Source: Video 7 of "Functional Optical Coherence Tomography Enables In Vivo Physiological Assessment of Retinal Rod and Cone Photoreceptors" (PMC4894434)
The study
The authors image the retina of living, anaesthetised adult northern leopard frogs (Rana pipiens) with a custom high-resolution OCT system. They stimulate the eye with visible green light (532 nm) and look for light-evoked changes in the near-infrared image, called intrinsic optical signals.

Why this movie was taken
It lets the reader compare the retina directly before and after stimulation, to help interpret brightness changes at individual pixels. It is described as two OCT images, one before and one after the stimulus; the file has 10 frames, and which frames are which is not labelled. Each is a single-panel greyscale cross-section (B-scan) through the retinal layers; brighter means more reflected light. There is no dye or genetic marker. The paper calls the relative bright spots in this movie photoreceptor outer segments; no layer is labelled in the frames. Stimulus length, frame timing and scale are not given for this movie; the system resolves about 3 µm.

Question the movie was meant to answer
Does the OCT image of the retina differ before and after light stimulation, and if so, where and in what way?

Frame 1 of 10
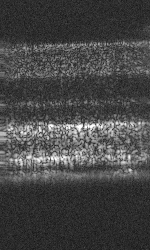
The living frog retina is seen here in depth, vitreous above and choroid below, with contrast coming only from how strongly each layer reflects near-infrared light. No layer is labelled, so I am assigning them by order. The grainy upper band is probably the nerve fibre, ganglion cell and inner plexiform layers, where membranes and synapses scatter light. Below it, the dark inner nuclear layer, a thin faint outer plexiform line and a dark outer nuclear layer hold the cell bodies and the photoreceptor synapses. The thick bright band beneath should be the photoreceptors, probably starting near the mitochondria-rich inner segments and ending where outer segments meet the pigment epithelium; the diffuse band below is probably pigment epithelium and choroid.

Frog rods have long, wide outer segments packed with rhodopsin discs. From other work, green light activates rhodopsin, then transducin and phosphodiesterase, cGMP falls, channels close and the cell hyperpolarises. Disc changes, water movement or outer-segment movement could alter reflectance, and the before/after comparison probes this.

This frame is probably the pre-stimulus state, though unlabelled. The layers are continuous, and discrete bright spots within the photoreceptor band, which the paper attributes to outer segments, provide the baseline. Speckle contributes to this texture, so one frame reveals no response.

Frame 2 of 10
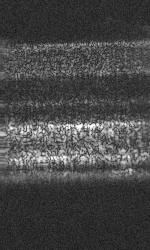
The photoreceptors keep their overall architecture over this interval, but the fine pattern of reflectance along their outer segments is rearranged. The brightest spots at the band's inner border, probably near the inner/outer segment junction, persist, so largely the same cells are being compared. The change is concentrated in the middle and deeper part of the band, where many small spots brighten, fade or change shape side by side. The bright row facing the pigment epithelium keeps most of its strong clusters, although some spots within it change too. The band shows no measurable swelling or thinning.

If the stimulus fell between these frames, such mixed changes could come from small disc or outer-segment movements early in phototransduction, which would alter interference between neighbouring scatterers. Motion from pulse or breathing can also rearrange speckle, and the grain of the inner retina changes as well. However, it changes much less, so uniform motion of the whole retina is a poor explanation on its own. With the stimulus unmarked, this is a candidate response, not a proven one.

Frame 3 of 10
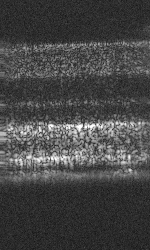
The photoreceptors return to exactly the reflectance state of frame 1. Every spot along the outer segments, and the grain of every other layer, is restored in full, so this is the first image shown again and not a second reshuffle. A living retina could not rebuild its speckle this completely, so the reversal says nothing about how fast the photoreceptors recover.

It does fit the description of two images, and it makes the step between frames 1 and 2 the likely before/after comparison. In that comparison the layers stay in register and the photoreceptor band neither swells nor thins measurably, while individual outer-segment spots brighten and dim beside one another. Light-driven disc or outer-segment movement is therefore still possible. The inner retina differs less between the two images, and some tissue motion may contribute to both changes. Which image came before the light is not shown.

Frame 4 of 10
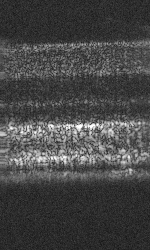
The photoreceptors return to exactly the state of frame 2, so the same two retinal images are alternating and this is no third response. The comparison is graded with depth. Strong reflectors at the inner border, and a small ring-like spot just beneath them, keep their place. The middle and deeper outer segments are redrawn most. The bright row facing the pigment epithelium again keeps most of its pattern, although single spots within it brighten or dim.

That makes two stable levels with a changed zone between them, which argues against sideways slippage of the whole retina. Progressive loss of pattern with depth is also a poor fit, because the outer row lies deeper yet is better preserved. A change inside the outer segments, where rhodopsin-packed discs scatter the light, fits more simply, probably through small shifts of discs or of whole outer segments. The faint layers beneath, probably pigment epithelium and choroid, also change, so blood flow or motion may add something there. With the stimulus unmarked, a light-driven cause remains a guess.

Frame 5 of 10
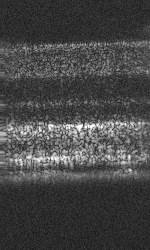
The photoreceptors are back in exactly the state of frames 1 and 3, so nothing new happens in the retina here, and the synaptic inner retina is likewise only restored. The repeat does allow a closer reading of the one difference on display. The outer segments change more than their brightness alone would predict. Among equally reflective points, those midway along the outer segments differ by about two to three times as much as those in the inner retina, and by roughly one and a half times as much as those near the inner border.

The persistence of strong reflectors at the inner border is therefore not just a matter of strong scatterers resisting small disturbances. Something specific to the outer segments probably differs between the two images, such as disc spacing or outer-segment position. The movie does not show which, and light is not yet established as the cause.

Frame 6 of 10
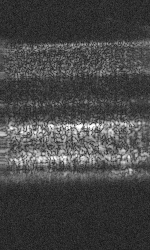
The photoreceptors go back to exactly the state of frames 2 and 4, so this interval adds no new light response. The outer segments again carry most of the difference, and the inner-border reflectors with the small ring beneath them stay in place. In the row facing the pigment epithelium, one compact bright spot dims and narrows while a neighbour brightens, although most clusters persist.

The synaptic inner retina keeps about the same sharpness and changes only part of its grain. That weaker change does not by itself show that motion is responsible. In the paper's difference movie for a 500 ms stimulus, two quiet frames come first, then the photoreceptor band fills with mixed signals, and the inner and outer plexiform layers follow several frames later. A synaptic response, slight tissue motion or both could therefore explain the inner-retinal difference here, and two images without timing cannot separate them.

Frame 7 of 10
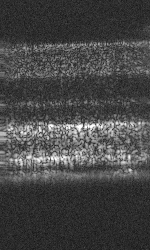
The photoreceptors return to exactly the state of frames 1, 3 and 5, and so do all the other layers. Crisp rounded spots reappear midway along the outer segments, and the compact spot in the row facing the pigment epithelium is again at its brightest. These are features of one of the two images and not a fresh response, so their timing cannot be read as photoreceptor kinetics.

The unchanged thickness of the band does not rule out outer-segment movement. In isolated amphibian rods (Xenopus), a bright flash shortens the outer segment by only about 100–200 nm, and the rod recovers within about 10 s (PMC7384764). A change of that size lies far below the roughly 3 µm this system resolves. It would still alter how light from neighbouring discs interferes, leaving the layers in place while individual spots brighten or dim. That is the pattern here, but pattern alone does not prove the cause.

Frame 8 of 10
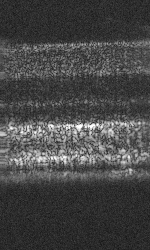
The photoreceptors switch back to exactly the state of frames 2, 4 and 6. The compact spot among the probable outer-segment tips dims and narrows without vanishing, and the rounded spots midway along the outer segments give way to a finer, more irregular texture. Stronger clusters in the same row, the inner-border reflectors and the small ring persist, so largely the same cells are being compared.

Because the reversal is exact, it comes from redisplay and is not recovery of the cells or scan-to-scan speckle. The spot still marks a real difference between the two images. It could come from nanometre-scale disc or outer-segment movement after rhodopsin activation. Tissue motion would have to disturb the outer segments more than the well-preserved rows on either side of them, so it is less likely to be the whole explanation, although the smaller changes in the inner retina could include it.

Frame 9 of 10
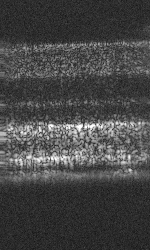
The photoreceptors return to exactly the state of frames 1, 3, 5 and 7. The compact spot among the probable outer-segment tips is bright again, and crisp rounded spots again fill the middle of the outer segments. The large inner-border reflectors and the small ring hold their places, and the band keeps its thickness. This is the same before/after difference displayed once more, not a cell responding twice.

The outer segments do not look displaced as a group. Small neighbourhoods along them still match best at almost the same place in the other image, but match poorly, so their internal pattern has changed where they stand. In amphibian and mammalian retinas, light makes rod outer segments shrink and shift toward the stimulating beam (PMC9013890). Movement of that kind could produce this re-patterning without any displacement large enough to see. Small tissue motion between the two scans remains possible as a contributor.

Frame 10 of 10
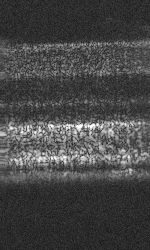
The photoreceptors switch back to exactly the state of frames 2, 4, 6 and 8, completing five showings of each image. The compact spot among the probable outer-segment tips is dimmer and narrower again, and the rounded spots midway along the outer segments give way to finer, irregular texture. The strong inner-border reflectors and the small ring persist, and the band's thickness is the same to within about 1%.

The repeats add no independent evidence, so the movie offers a single pair of retinal states. Between them, local gains and losses are most intense midway and deeper along the outer segments, weaker in the bright rows on either side, and weaker again in the inner retina. Small disc or outer-segment movements after rhodopsin activation could cause this through interference. Some motion may contribute, and because neither image is labelled, no spot's change can be called light-evoked brightening or dimming.

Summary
The frog's photoreceptors turn light into an electrical signal. From other work, green light activates rhodopsin in the outer-segment discs, transducin and phosphodiesterase lower cGMP, and channel closure hyperpolarises the cell. Fast optical signals and outer-segment deformation begin before that electrical response and persist when it is blocked, so they are tied to the early steps at the discs (PMC9013890). The movie shows only reflectance. It holds exactly two retinal images: all odd frames are identical, and so are all even frames. Between them, neighbouring spots along the probable outer segments gain or lose reflectance, most strongly midway and deeper along their length. Strong reflectors at the band's inner border and most of the bright row facing the pigment epithelium persist, and band thickness is unchanged to within about 1%. Inner-retinal grain changes less. No time labels are available, so response speed and recovery are unknown.

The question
The movie answers partly. The two images do differ, and most of the difference lies in the photoreceptor band, probably inside the outer segments. It is a mixture of local brightening and dimming, with no visible swelling, thinning or layer displacement. This is not simply because the band is bright: at equal reflectance, points midway along the outer segments change about two to three times as much as points in the inner retina. Whole-retina motion is therefore unlikely to be the sole cause. The paper's other difference movies support a link to light, though no stimulus is marked in the frames: two quiet frames come first, then mixed signals appear mainly in the photoreceptor band. This movie has no unstimulated pair of its own and neither image is labelled, so it cannot give the sign of any spot's response or exclude a contribution from motion. Repeated frames are not repeated trials.

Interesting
First, neighbouring outer-segment spots change in opposite directions. Similar nanometre-scale movements could produce opposite interference, or cells could respond differently. In isolated Xenopus rods, a bright flash shortens the outer segment by about 100–200 nm, with recovery within about 10 s (PMC7384764), far too little to resolve here. I am confident of the mixture, not of its cause. Phase-resolved OCT with repeated flashes and no-flash controls could separate these.

Second, the changed zone lies between two better-preserved rows, at the inner border and facing the pigment epithelium. If light drives the change, discs along the outer segment may be rearranged while its ends stay close to their original positions. My confidence is moderate in the pattern and low in this reading. Matching the rows to histology and tracking the phase at each would test it.

Third, the synaptic layers also change, though less. In the paper's 500 ms difference movie, signals there appear several frames after those in the photoreceptor band, which could mean a downstream response or slow tissue motion. Two untimed images cannot tell. Blocking photoreceptor synapses during a timed recording would.

